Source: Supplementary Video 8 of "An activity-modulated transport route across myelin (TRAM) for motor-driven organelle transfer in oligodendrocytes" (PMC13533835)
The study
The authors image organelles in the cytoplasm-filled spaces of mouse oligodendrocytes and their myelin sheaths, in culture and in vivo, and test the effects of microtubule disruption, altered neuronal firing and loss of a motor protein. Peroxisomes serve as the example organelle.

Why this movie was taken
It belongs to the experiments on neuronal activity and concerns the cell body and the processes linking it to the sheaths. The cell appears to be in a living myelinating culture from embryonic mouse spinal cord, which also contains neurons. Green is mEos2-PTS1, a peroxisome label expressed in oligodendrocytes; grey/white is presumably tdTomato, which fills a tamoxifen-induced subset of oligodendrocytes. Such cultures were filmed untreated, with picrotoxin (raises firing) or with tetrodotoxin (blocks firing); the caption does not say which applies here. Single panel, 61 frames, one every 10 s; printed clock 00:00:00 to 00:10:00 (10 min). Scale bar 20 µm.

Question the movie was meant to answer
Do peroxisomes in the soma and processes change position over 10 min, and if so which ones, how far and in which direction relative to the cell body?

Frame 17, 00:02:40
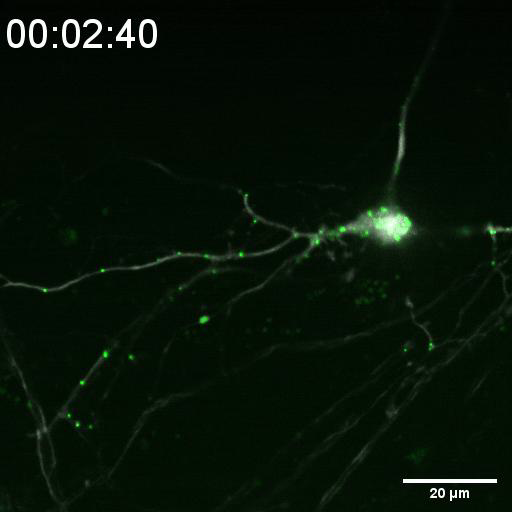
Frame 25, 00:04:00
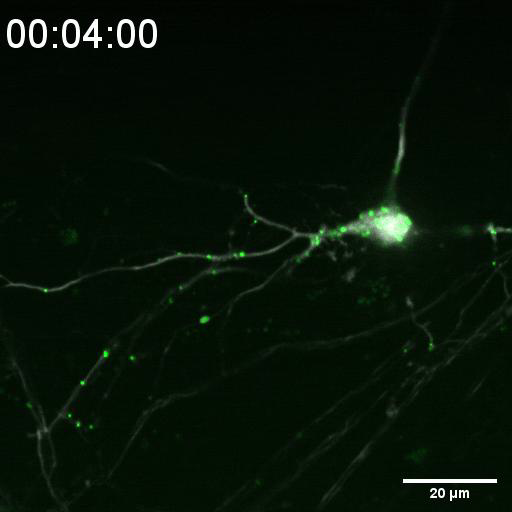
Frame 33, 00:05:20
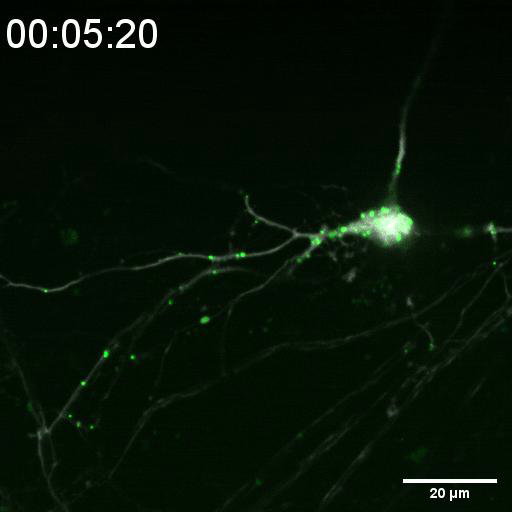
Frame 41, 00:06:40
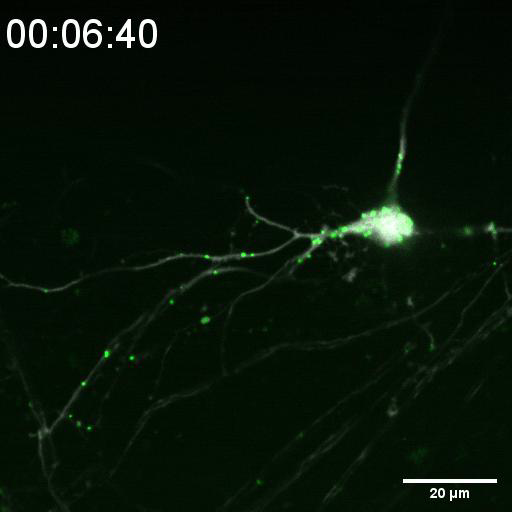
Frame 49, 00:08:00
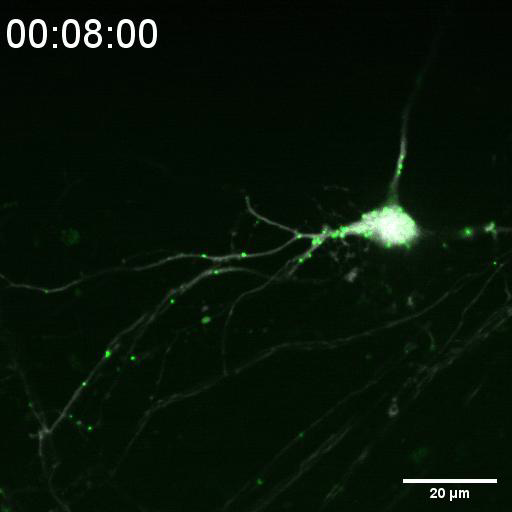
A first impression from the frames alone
Two peroxisome journeys stop at the same spot on the fork, minutes apart. Seen: the fork is empty at the start. A peroxisome pauses there around 02:30-02:40 before leaving along the lower branch. From 07:30 a peroxisome coming inward along that branch stops at what looks like the same place, within about 1 µm, and stays to the end, about 2.5 min, without going on to the soma. Inference: the fork may be a capture or decision point, through microtubule ends or crossings, an ER or mitochondrial contact, or balanced motors, and not just a place passed through. The first runner crossed it with at most a brief slowing, so capture would be selective. If the inward traveller is the earlier outgoing one, it made a round trip of about 10 µm or more and returned to its starting site. Two stops cannot exclude chance.

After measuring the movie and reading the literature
A peroxisome changes branches at a process fork
In one myelin-forming cell, a single small organelle (a peroxisome) appeared to come in along one branch, turn back just past the fork and leave along the other branch, and later a peroxisome, possibly the same one, came back to the fork and stayed for at least two and a half minutes.

The tests that would show a fork mechanism could not be run here: there is one fork, four arrivals, no microtubule or ER label, and no photoconversion. Within that limit, the two arrivals reported are real, but the story told about them needs changing.

Aligning the frames on the tdTomato processes leaves about 0.1 µm of residual drift at the fork. Kymographs along both branches then show four arrivals. Runner 1 is at the fork in a single frame (8) and is 8 µm out along the lower branch by frame 10.

The peroxisome said to pause and leave along the lower branch did not come from the soma. It began about 7 µm out on the upper branch, moved in, crossed the fork at frames 11-12 without stopping, rested about 1.2 µm inside the stem (frames 13-15), turned back, was at the fork for two frames (16-17), and left by the lower branch. The 'pause' is part of a slow reversal, and the apparent change of branch (1 event) is the more interesting point. Steps are 2.1 µm or less and brightness is steady through the turn. Against it, sampling is every 10 s and brightness more than doubles later (frames 19-21).

The last stop is firm. A peroxisome coming inward along the lower branch reaches the fork at frame 46 and remains to frame 61, at least 150 s, creeping about 0.5-0.8 µm towards the stem. It arrives well within 1 µm of the earlier position; the closer 0.2 µm match is doubtful because the fork itself leaves a background peak that can bias a dim spot. Whether it is the organelle that left earlier is unresolved, because mover and resident merge in frames 24-34. The proposed round trip also has the wrong origin.

Is the fork special? One of four arrivals made a clear stop. Rests of about 50-100 s occurred elsewhere, and another peroxisome sat at 13 µm throughout. A post hoc chance estimate, by hand, is 0.07-0.2. Static puncta show a threshold-dependent excess near branch points, confounded by skeleton spurs. One of four other movies viewed has a suggestive rest at a process corner; Video 5 shows none at a large fork. Capture is possible but not shown.

The paper reports stasis, reversal and crossing paths, and measures process transport as outward and inward distance; its figure images were not available. Mitochondria are known to settle at dendritic branch points (PMC4749546; PMC5940173). I judge this ordinary stop-and-go transport, with one apparent branch change worth counting in the authors' raw films.

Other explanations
1. Fork as a real capture or decision point (about 25%). For: co-location, the 150 s stay, and a reversal within 1.3 µm of the fork; bright static puncta lay within 1.5 µm of automatic branch points in 29-72% of cases against 25-35% expected (p 0.001-0.53 depending on thresholds). Against: the permissive count shows almost no excess (41% vs 35% within 1 µm); spurs at puncta inflate the branch points; 2 of 4 passages without a stop; long rests elsewhere; no microtubule, ER or mitochondrial label.
2. Drift or display artefact creates the co-location (<5% for the stops; the vertex background may sharpen the apparent match). Drift was corrected. Display brightening of the soma does not move spots. Frame 10 has a dark line artefact; frames 9 and 11 are unaffected.
3. Two organelles exchanged rather than one changing branch (about 30%). Against: frames 7-19 form a chain with steps of 2.1 µm or less, peak brightness is similar through the turn (61-77, frames 11-17), and no other resolved spot lies between it and the base cluster at about -4 µm. For: frames are 10 s apart, and peak brightness rises from 67 at frame 19 to 171 at frame 21, which may be focus but is not explained. At those frames only one spot is visible there.
4. The returner is not organelle 2 (about 35%). They merge with a resident spot in frames 24-34; mover intensities before (2470-3871) and after (2390-3246) overlap.

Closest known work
Nearest: PMC13533835 (opened): same movie; reports pauses and reversals of oligodendrocyte peroxisomes, not forks. What is left as new is one apparent change of branch. PMC4749546 (opened): mitochondria enriched more than 15-fold at branch points of mature retinal ganglion cell dendrites; same kind of place, but a different organelle and cell, and stable positions. PMC5940173 (opened): mitochondria and Apc2 positioned at fly dendrite branch points; a lead for mechanism, not peroxisomes or oligodendrocytes. PMC6134038 (abstract opening only): mitochondria with RNAi machinery at axonal branch points. PMC4882512 (abstract opening only): saltatory, microtubule-dependent peroxisome movement in patient cells. Seven searches showed no paper on peroxisomes at oligodendrocyte branch points; this does not prove there is none.

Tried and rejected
Enrichment of static puncta at branch points: depends on ridge and puncta thresholds, and spurs at puncta create false branch points, so not used either way. Intensity matching to identify the returner: not decisive. Sub-pixel match at the fork: biased by vertex background, so not used as proof of a single docking site. Not run, and needed: fork dwell against matched unbranched segments in many cells; faster imaging or single-organelle photoconversion; full kymographs of the other movies. Two runs failed on an import error or were swamped by warnings and were redone.

